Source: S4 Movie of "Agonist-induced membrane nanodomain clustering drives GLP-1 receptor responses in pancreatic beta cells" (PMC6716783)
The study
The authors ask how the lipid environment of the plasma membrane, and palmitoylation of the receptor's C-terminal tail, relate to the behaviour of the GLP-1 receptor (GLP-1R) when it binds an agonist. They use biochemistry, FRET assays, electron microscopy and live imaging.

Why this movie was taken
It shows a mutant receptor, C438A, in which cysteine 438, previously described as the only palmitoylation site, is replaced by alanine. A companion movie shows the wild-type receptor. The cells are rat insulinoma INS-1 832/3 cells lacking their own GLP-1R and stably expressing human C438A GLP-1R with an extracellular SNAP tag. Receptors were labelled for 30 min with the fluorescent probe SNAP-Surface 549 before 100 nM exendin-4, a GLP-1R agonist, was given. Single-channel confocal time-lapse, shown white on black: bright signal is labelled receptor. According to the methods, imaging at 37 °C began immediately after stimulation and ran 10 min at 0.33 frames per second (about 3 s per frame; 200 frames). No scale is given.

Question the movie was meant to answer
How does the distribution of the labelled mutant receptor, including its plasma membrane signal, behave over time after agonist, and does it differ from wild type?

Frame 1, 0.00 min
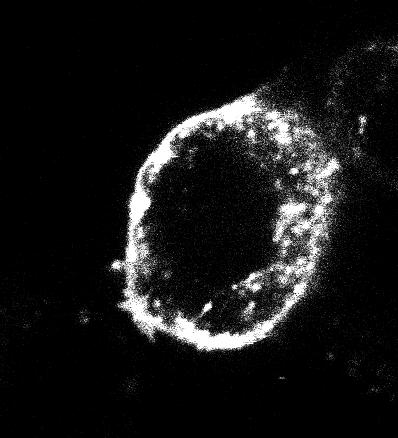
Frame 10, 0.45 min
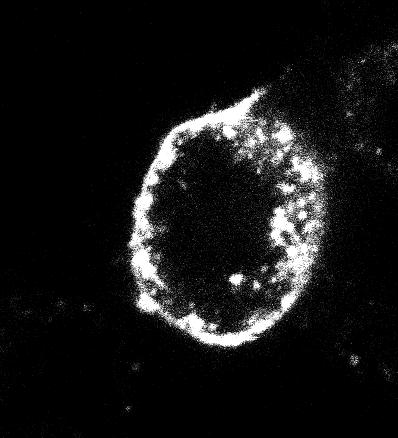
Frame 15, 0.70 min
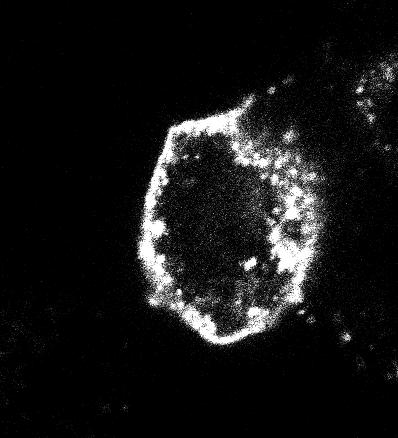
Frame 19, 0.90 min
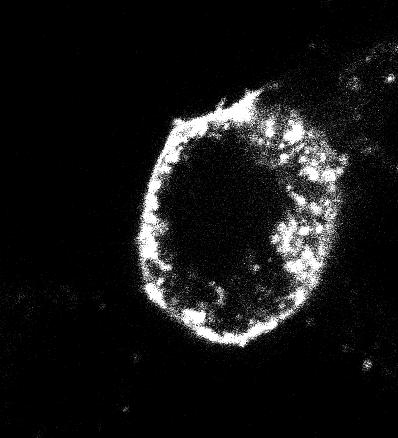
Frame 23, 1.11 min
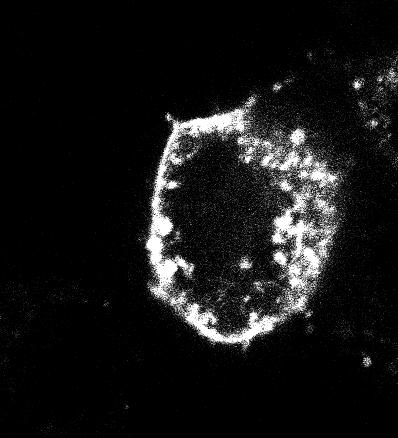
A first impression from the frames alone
The low-expressing neighbour ends with bright puncta and no clear rim, unlike the bright cell. Frames: the neighbour begins as a faint, hazy outline with few puncta, shows clear puncta from about 0.7 min, and from about 6.5 min holds a row of large bright puncta without a comparable membrane line. The bright cell keeps its rim. Inference: the mutant may still internalise in a cell with little receptor, so retention in the bright cell could partly reflect saturation of the uptake machinery by overexpression. The moving focal plane and the cropped view of the neighbour are strong alternatives.

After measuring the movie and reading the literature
Dim neighbour's late bright spots: new material arrives
A faint cell at the edge of one movie seems to swap its outline for bright spots, but the late bright material comes in from outside the picture after the view has shifted, so this single cell cannot show that weakly expressing cells take in the mutant receptor better.

The tests this idea needs could not be run. There is one scorable dim neighbour in one C438A movie, cropped and in a single plane, so its total receptor and its uptake cannot be measured.

The reader saw a faint cell start as an outline and end as bright spots without a rim, and asked whether mutant receptor is taken up better where there is less of it. Beginning and end are right. An outline is visible in the first nine frames, small puncta follow within about a minute, and large bright objects occupy the corner from about 6.5 min.

They are not joined by a simple conversion. Signal in a fixed box doubles, falls to its minimum at frame 115, then triples. The late bright material is first seen at the right edge of the frame and extends left over frames 127-139. For several frames it is a continuous band brighter than the starting rim.

The section through the bright cell also changes: its dark nucleus-like area shrinks and then quadruples, and its rim-to-interior ratio goes from 2.3 to 1.6 to 3.6. Its edge facing the neighbour sharpens. But this change is largely over by frame 121 and is flat during the entry, so focus change may explain the fading of the first pattern, not the arrival of the second. A dim edge also persists between the two, so the late material may belong to the same cell. Where it came from and why are untested.

Brightening is not proof of new material: real uptake in the wild-type movie raises in-plane signal 2.6-fold.

One wild-type bright/dim pair gives a mixed answer. The dim cell's rim fell earlier, which favours the idea; the bright cell ended with as little or less of its starting rim, which does not. One pair cannot settle it. The late objects in the C438A movie are about as bright as the bright cell's rim, so calling their owner a low expresser is unsafe, and clipping hides some of the bright cell's loss.

The paper already shows that C438A uptake is reduced, not absent (Fig 5I), so early puncta are expected. I found no expression-per-cell analysis in the passages read; S4 Fig could not be viewed. Saturable uptake is an established idea for EGFR, while work on the beta2-adrenergic receptor argues against limiting GRK or arrestin.

I score this as a field-of-view effect added to ordinary partial uptake, at about 65%. Matched-expression z-stacks would be needed.

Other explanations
A. Ordinary partial uptake in the dim neighbour, about 60% as a contributor to the early puncta (not exclusive). For: puncta form in frames 11-60; Fig 5I shows C438A still internalises. Against: section is changing; a punctum-like spot exists at frame 1; it does not explain entry from the edge.
B. The same neighbour, its own endosomes gathering at the edge in view, about 30%. For: continuous edge position. Against: peak rises about five-fold in 20 frames, starting from the frame edge.
C. Low expression gives greater fractional uptake, with saturation in the bright cell, about 7%. For: the dim S3 cell dropped earlier (frame 63: 0.56 against 0.72 of start; 0.60 against 1.40). Against: the bright S3 cell ended as low or lower (frames 147-171: 0.22-0.33 against 0.33-0.49; a check: about 0.32 against 0.38). One pair, wild type. The late objects are about as bright as the bright cell's rim, so 'low expresser' is unsafe for them.
D. Bleed-through, clipping or bleaching, under 5%: empty background stays near zero and bleaching cannot brighten.

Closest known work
Nearest: PMC6716783 (source; opened in passages): same mutant, cells and agonist; reduced but real internalisation. Not covered in what I read: dependence on expression per cell.
PMC5741375 (opened in passages): introduction says EGFR uptake becomes largely clathrin-independent at high EGF, presumably by saturation of the clathrin pathway; similar idea, different receptor, driven by ligand dose.
PMC2798957 (opened in passages): argues GRKs and arrestins exceed even overexpressed beta2-adrenergic receptor; speaks against assuming saturation, though for desensitisation.
PMC11975949 (opened in passages): GLP-1R C-tail swaps alter endocytosis rate; no expression test in the passages read.
Other hits were read as titles and openings only. Nothing is left as a new result; only an untested question remains.

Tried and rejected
My first reading, that one focus shift explains everything and that the old outline and new band are clearly separate in position, was narrowed: section measures are flat at entry and a dim edge is continuous. Signal rise alone as proof of new material: rejected (S3 rises 2.6-fold). Left and lower-right dim areas: signals vary about 2-fold without traceable outlines, not scored. S3 rim by two methods: both register rim loss but disagree on the size and timing, and in a check puncta near the edge inflate single readings (dim cell 0.93 at frame 183), so no expression effect of modest size can be confirmed or excluded.

